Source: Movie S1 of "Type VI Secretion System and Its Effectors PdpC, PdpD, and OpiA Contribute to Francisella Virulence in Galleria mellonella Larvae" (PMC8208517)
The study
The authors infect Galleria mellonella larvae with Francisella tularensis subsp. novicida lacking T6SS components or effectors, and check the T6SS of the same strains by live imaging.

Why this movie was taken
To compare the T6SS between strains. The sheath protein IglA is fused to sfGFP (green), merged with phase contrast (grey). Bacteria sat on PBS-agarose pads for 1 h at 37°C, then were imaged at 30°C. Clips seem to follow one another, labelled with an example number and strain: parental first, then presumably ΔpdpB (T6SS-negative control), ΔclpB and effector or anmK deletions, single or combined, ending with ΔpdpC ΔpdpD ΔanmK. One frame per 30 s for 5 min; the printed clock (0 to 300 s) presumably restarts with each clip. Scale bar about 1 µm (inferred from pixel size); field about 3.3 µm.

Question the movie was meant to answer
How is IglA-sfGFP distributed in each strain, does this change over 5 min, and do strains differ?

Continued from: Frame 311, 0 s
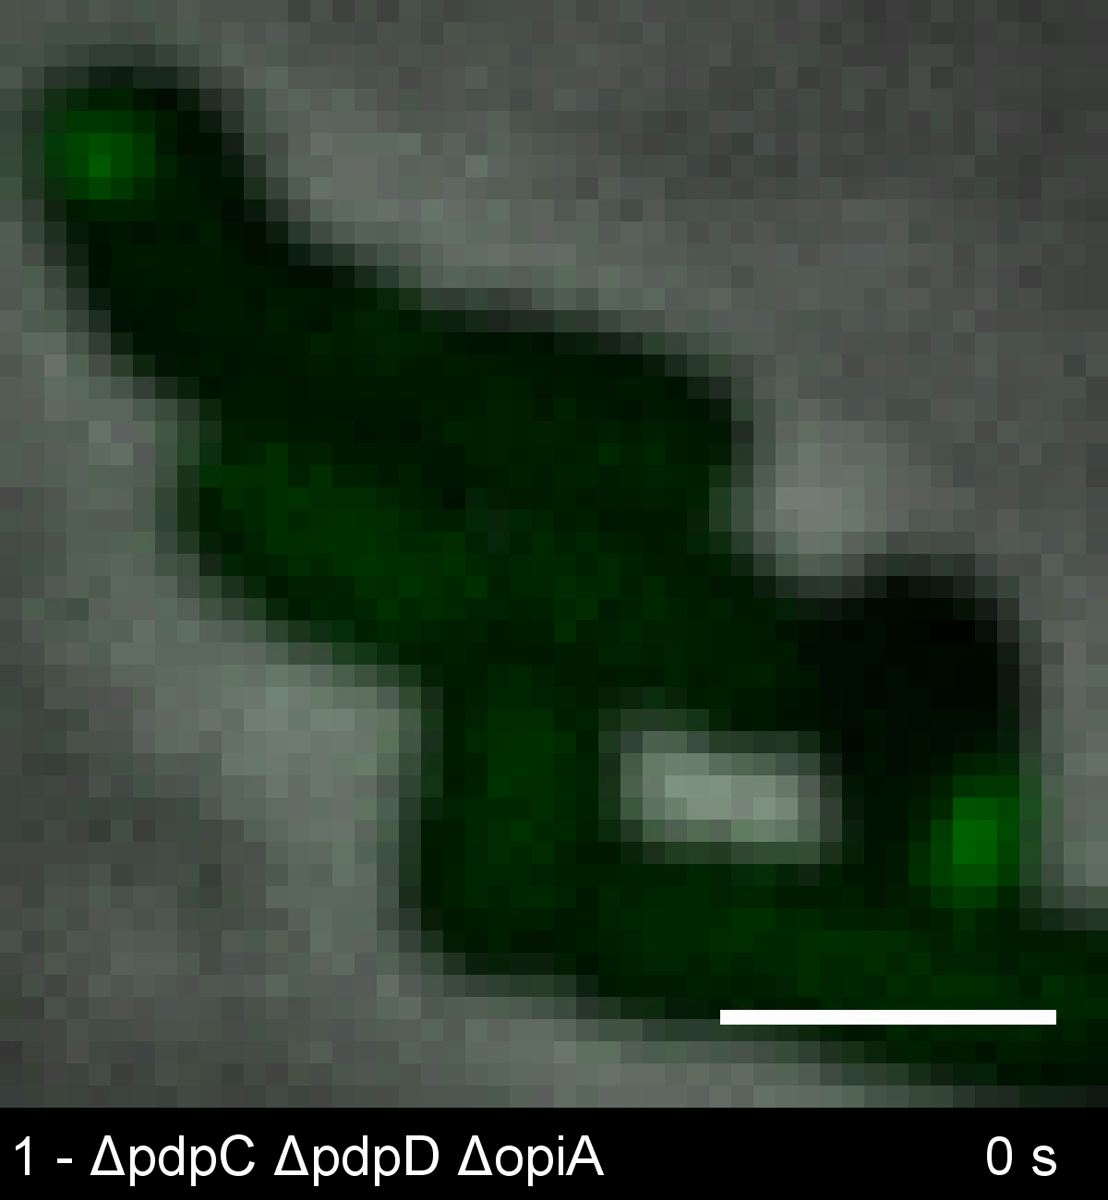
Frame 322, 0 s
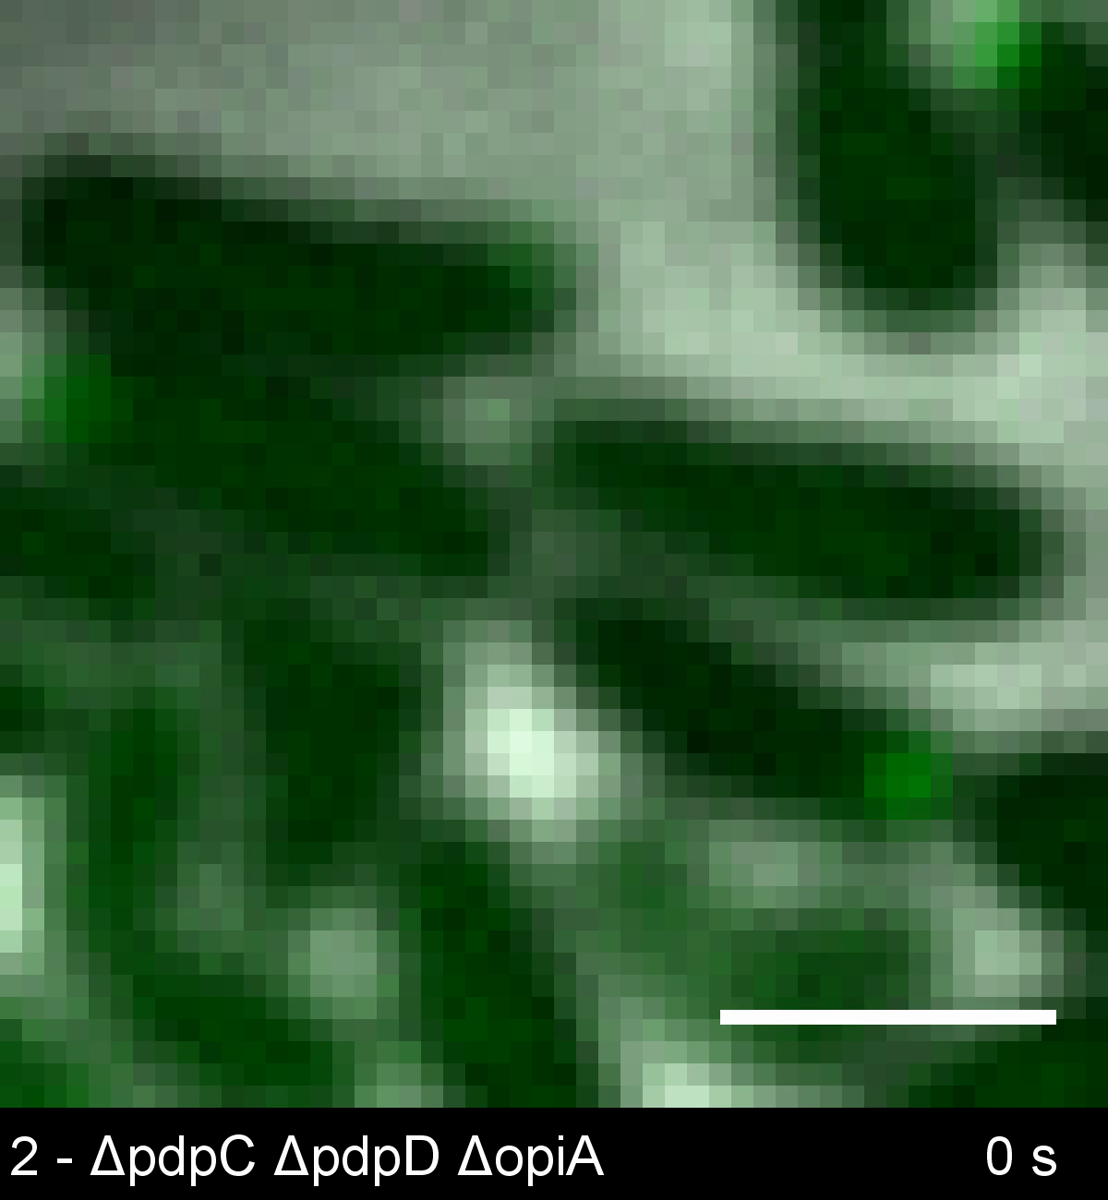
Francisella lacking PdpC, PdpD and OpiA runs nearly the whole sheath cycle in one rod, so AnmK and OpiB1-3 can be the only candidate effectors left without visibly stalling it. The middle rod began diffuse, had a focus near its end by 30 s, and extended it to about 0.6 µm by 90 s as its cytosol darkened. At 120 s the structure was about 0.4 µm long and half again as bright, so apparent contraction fell within 30 s, far faster than disassembly. It kept that form to 180 s, then rounded up and moved to the cell edge by 210 s, probably a spent sheath shrinking or turning at its anchor. By 300 s it had dimmed and the cytosol was refilling, probably through ClpB.

The short rod was at a later stage: its slightly elongated focus became compact by 60 s, possibly by contraction or further shortening of a spent sheath, then faded until gone by 240 s as the empty cytosol refilled. The upper cell's polar focus had largely dissolved by 60 s, with its cytosol brighter.

The crowded second group starts mostly diffuse, but one rod carries a clear polar focus in dim cytosol, of unknown stage.

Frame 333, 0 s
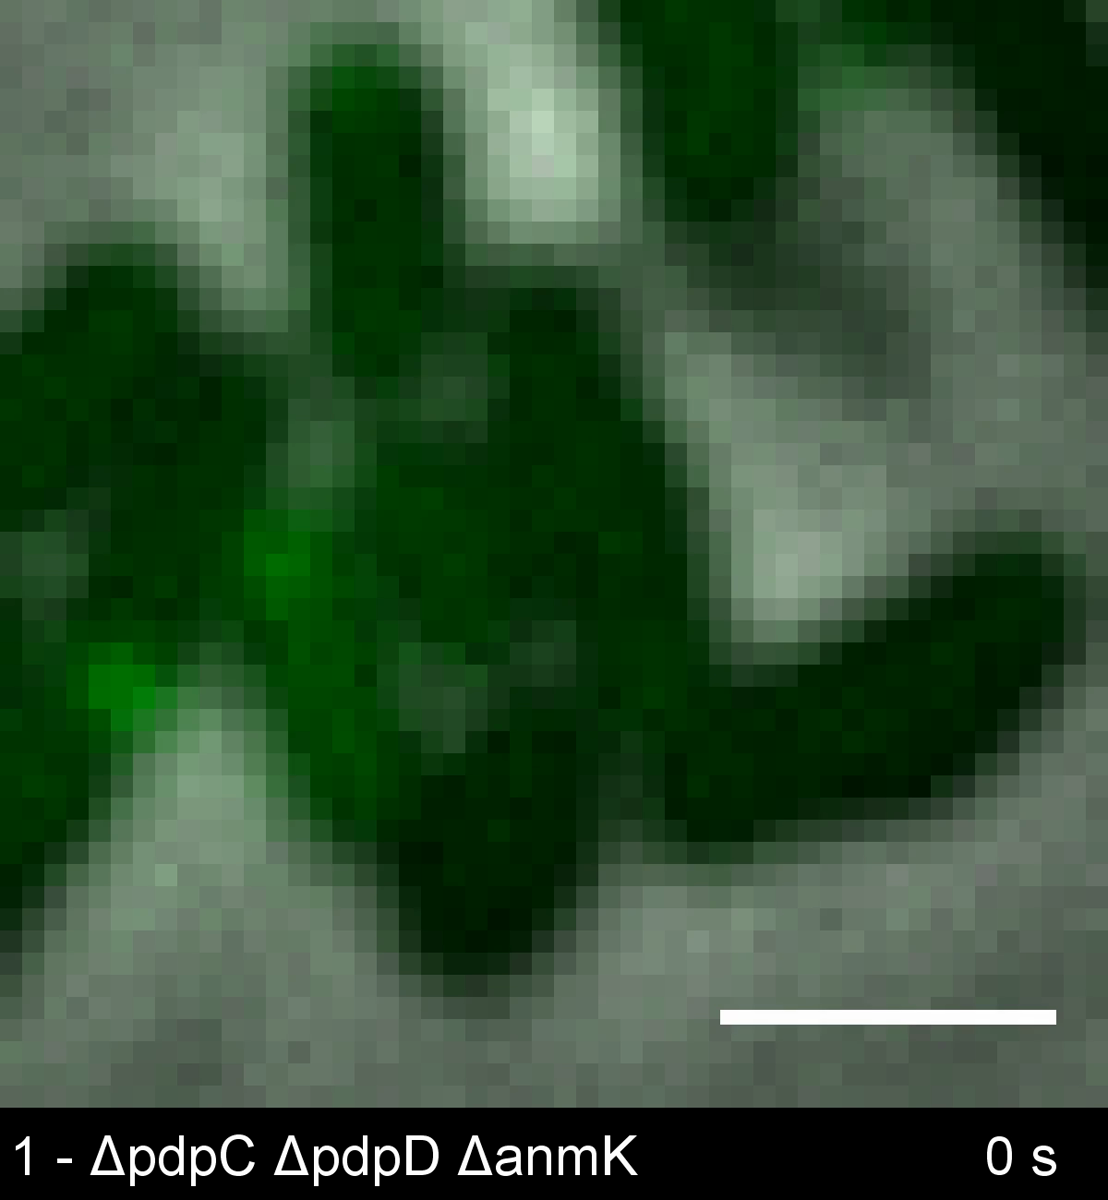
Francisella lacking PdpC, PdpD and OpiA repeats the cycle in its second group, with neighbouring rods out of phase. The clear polar focus of unknown stage was a late one: by 60 s it had gone and that cell's dim cytosol had refilled, probably as ClpB returned IglA to the free pool. The rod above it was diffuse at first, had a faint polar spot at 60 s, and extended a sheath inward to about 0.5 µm by 150 s while the rest of its cytosol emptied. At 180 s the IglA was a shorter, brighter focus, and by 210 s it was compact at the starting pole, as expected for contraction toward a polar baseplate. By 300 s it had lost most of its excess signal and the cytosol had largely refilled, so disassembly was well advanced. A third cell's focus brightened until 60-90 s, then vanished by 180 s.

The first ΔpdpC ΔpdpD ΔanmK group, which keeps OpiA and OpiB1-3, starts with one clear focus at a cell edge and a weaker one at the end of a rod still rich in diffuse IglA, perhaps an early sheath.

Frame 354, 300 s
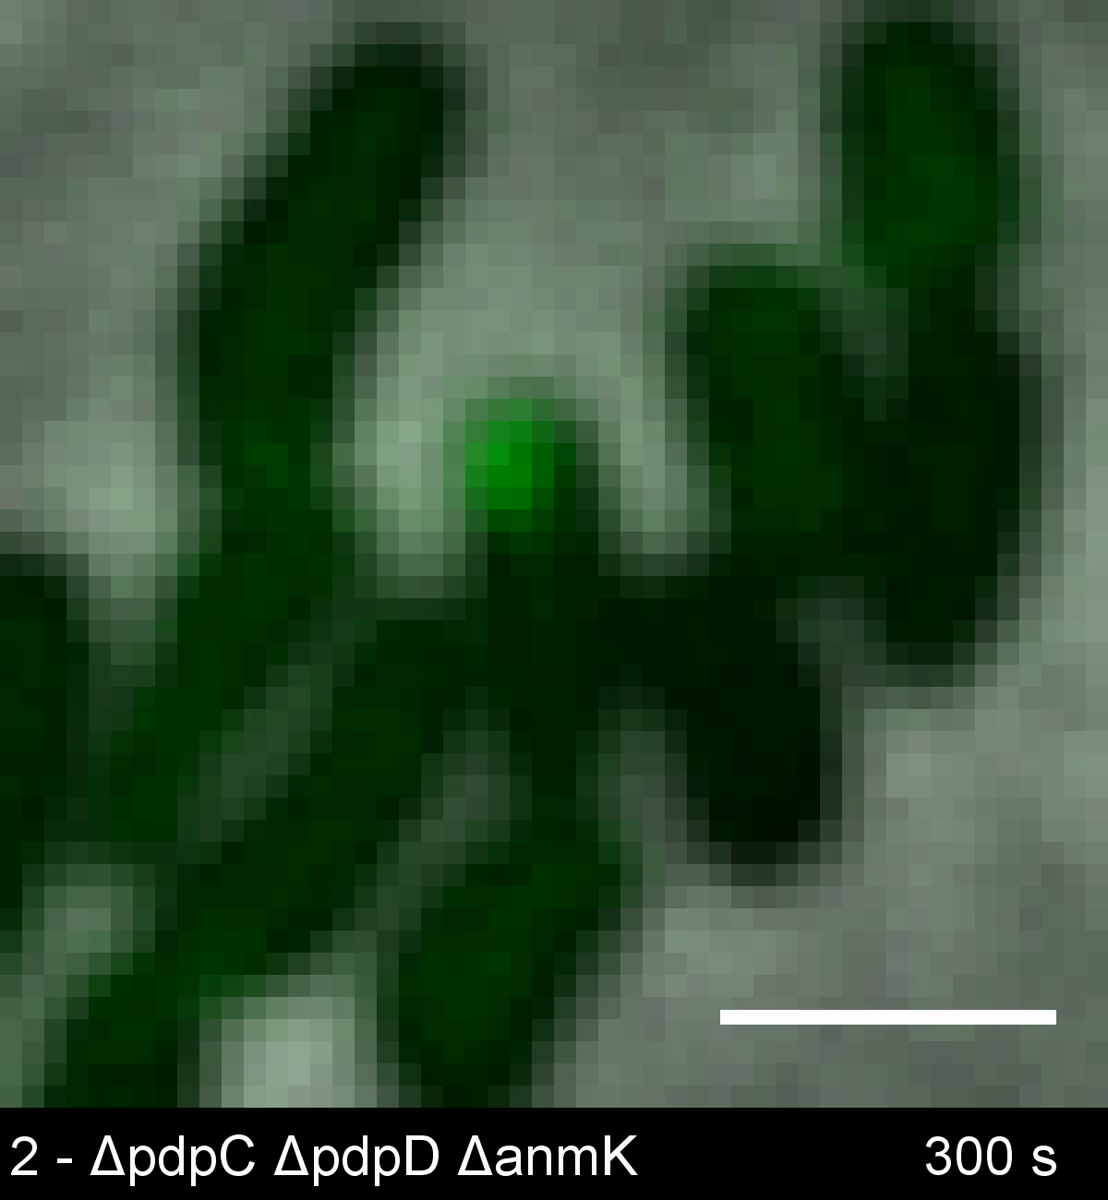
Francisella lacking PdpC, PdpD and AnmK still builds sheaths and apparently fires them, with OpiA and OpiB1-3 left. In the first example, the rod at the side of the group began diffuse, had a sheath about 0.4 µm long at its inner pole by 120 s in darkened cytosol, and held a compact, brighter focus there by 150 s, as expected after contraction. By 300 s this was smaller and dimmer, probably early ClpB-dependent disassembly, though the cytosol had only slightly refilled. The initial edge focus was nearly gone by 120 s, but the weaker one persisted without growing or fading, so my "early sheath" reading is not supported.

In the second, one rod had only a faint polar spot at 90 s, an oblique sheath about 0.5 µm long by 210 s, and a bright, compact focus at the starting pole from 240 to 300 s in depleted cytosol. Its neighbours stayed diffuse. In earlier work this triple mutant assembled about 30% fewer sheaths than the parent but cycled them normally (PMC5481754); one example per field cannot test that. Across these clips, only losing PdpB or ClpB clearly broke the cycle.

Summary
These Francisella cycle IglA between a free cytosolic pool and a contractile sheath. Typically, a diffuse rod forms a faint polar focus and extends it inward to about 0.4-0.8 µm over roughly 1-2 min, while its cytosol darkens. Within one 30 s interval the IglA then becomes shorter (about 0.3-0.5 µm) and usually brighter, mostly back toward the starting pole, as expected for contraction; I could date this change in 31 rods. The focus then fades over about 1-3 min as the cytosol refills, probably through ClpB-dependent unfolding. One ΔpdpC ΔpdpD ΔopiB1-3 rod nucleated, extended, compacted at 240 s and had dissolved its sheath by 300 s. These steps and times fit an earlier study of this strain (PMC5481754).

Cells start independently, so neighbours are often at different stages while others stay diffuse. ΔpdpB cells stayed diffuse to 300 s, apart from faint, transient spots. ΔclpB cells kept bright foci to 300 s without refilling. The last ΔpdpC ΔpdpD ΔanmK frame still shows a compact polar focus in depleted cytosol beside diffuse neighbours. Effector secretion itself is not visible.

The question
The movie answers this well for distribution and dynamics, less well for frequency. Parental close-ups are shown at one time point only, one with bright polar foci and one diffuse. The paper's wide-field movie of the same strains fills the gap: 74 of 83 parental foci nearly vanished at some point within 5 min, and rods there went through extension, sudden compaction and fading. In ΔpdpB only 1 of 26 faint foci changed that much; in ΔclpB 86 of 769 did, while 591 stayed near full strength. Every effector or anmK strain showed extension followed by apparent contraction, and disassembly was seen or had begun in all but ΔpdpC ΔpdpD, whose two sheaths fired too late or kept their focus to 300 s. So the effectors and AnmK appear dispensable for sheath dynamics. In the wide fields, the number of dynamic foci varies widely between strains but does not fall steadily as more effectors are deleted; with two fields per strain, perhaps at different cell densities, this is no test of rates.

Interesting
1. Sheaths seem to fire about when they stop growing. Most were still lengthening in the frame before they shortened; the nearest to a pause was a ΔpdpC ΔpdpD ΔanmK ΔopiB1-3 sheath that crept from 0.6 to 0.7 µm between 60 and 150 s. Reaching full length, or running out of free IglA, could trigger contraction. Moderately sure; imaging at 1-2 s intervals at different IglA and IglB levels would test this.

2. Free IglA may limit each cell to about one sheath at a time. Assembly repeatedly darkened the cytosol, and I saw no clear second sheath in a depleted cell. In the wide fields, one parental rod lost its focus by 150 s, refilled its cytosol, and by 240 s had extended a new sheath at the same pole, so refilling can be followed by another round from the same site. In the long ΔopiB1-3 cell, the far half kept its IglA, perhaps behind a septum. Depletion is fairly certain, limitation less so; raising IglA and IglB expression and staining septa would test both.

3. Some spent sheaths may leave their anchor. Most compact foci moved toward the starting pole, but one formed and stayed mid-sheath in ΔpdpC ΔpdpD ΔanmK ΔopiB1-3, and a ΔclpB focus moved into the cell body. Low confidence, since side anchoring, projection, or a ClpB-independent aggregate in ΔclpB could explain them; co-imaging a labelled baseplate or membrane-complex protein would decide.

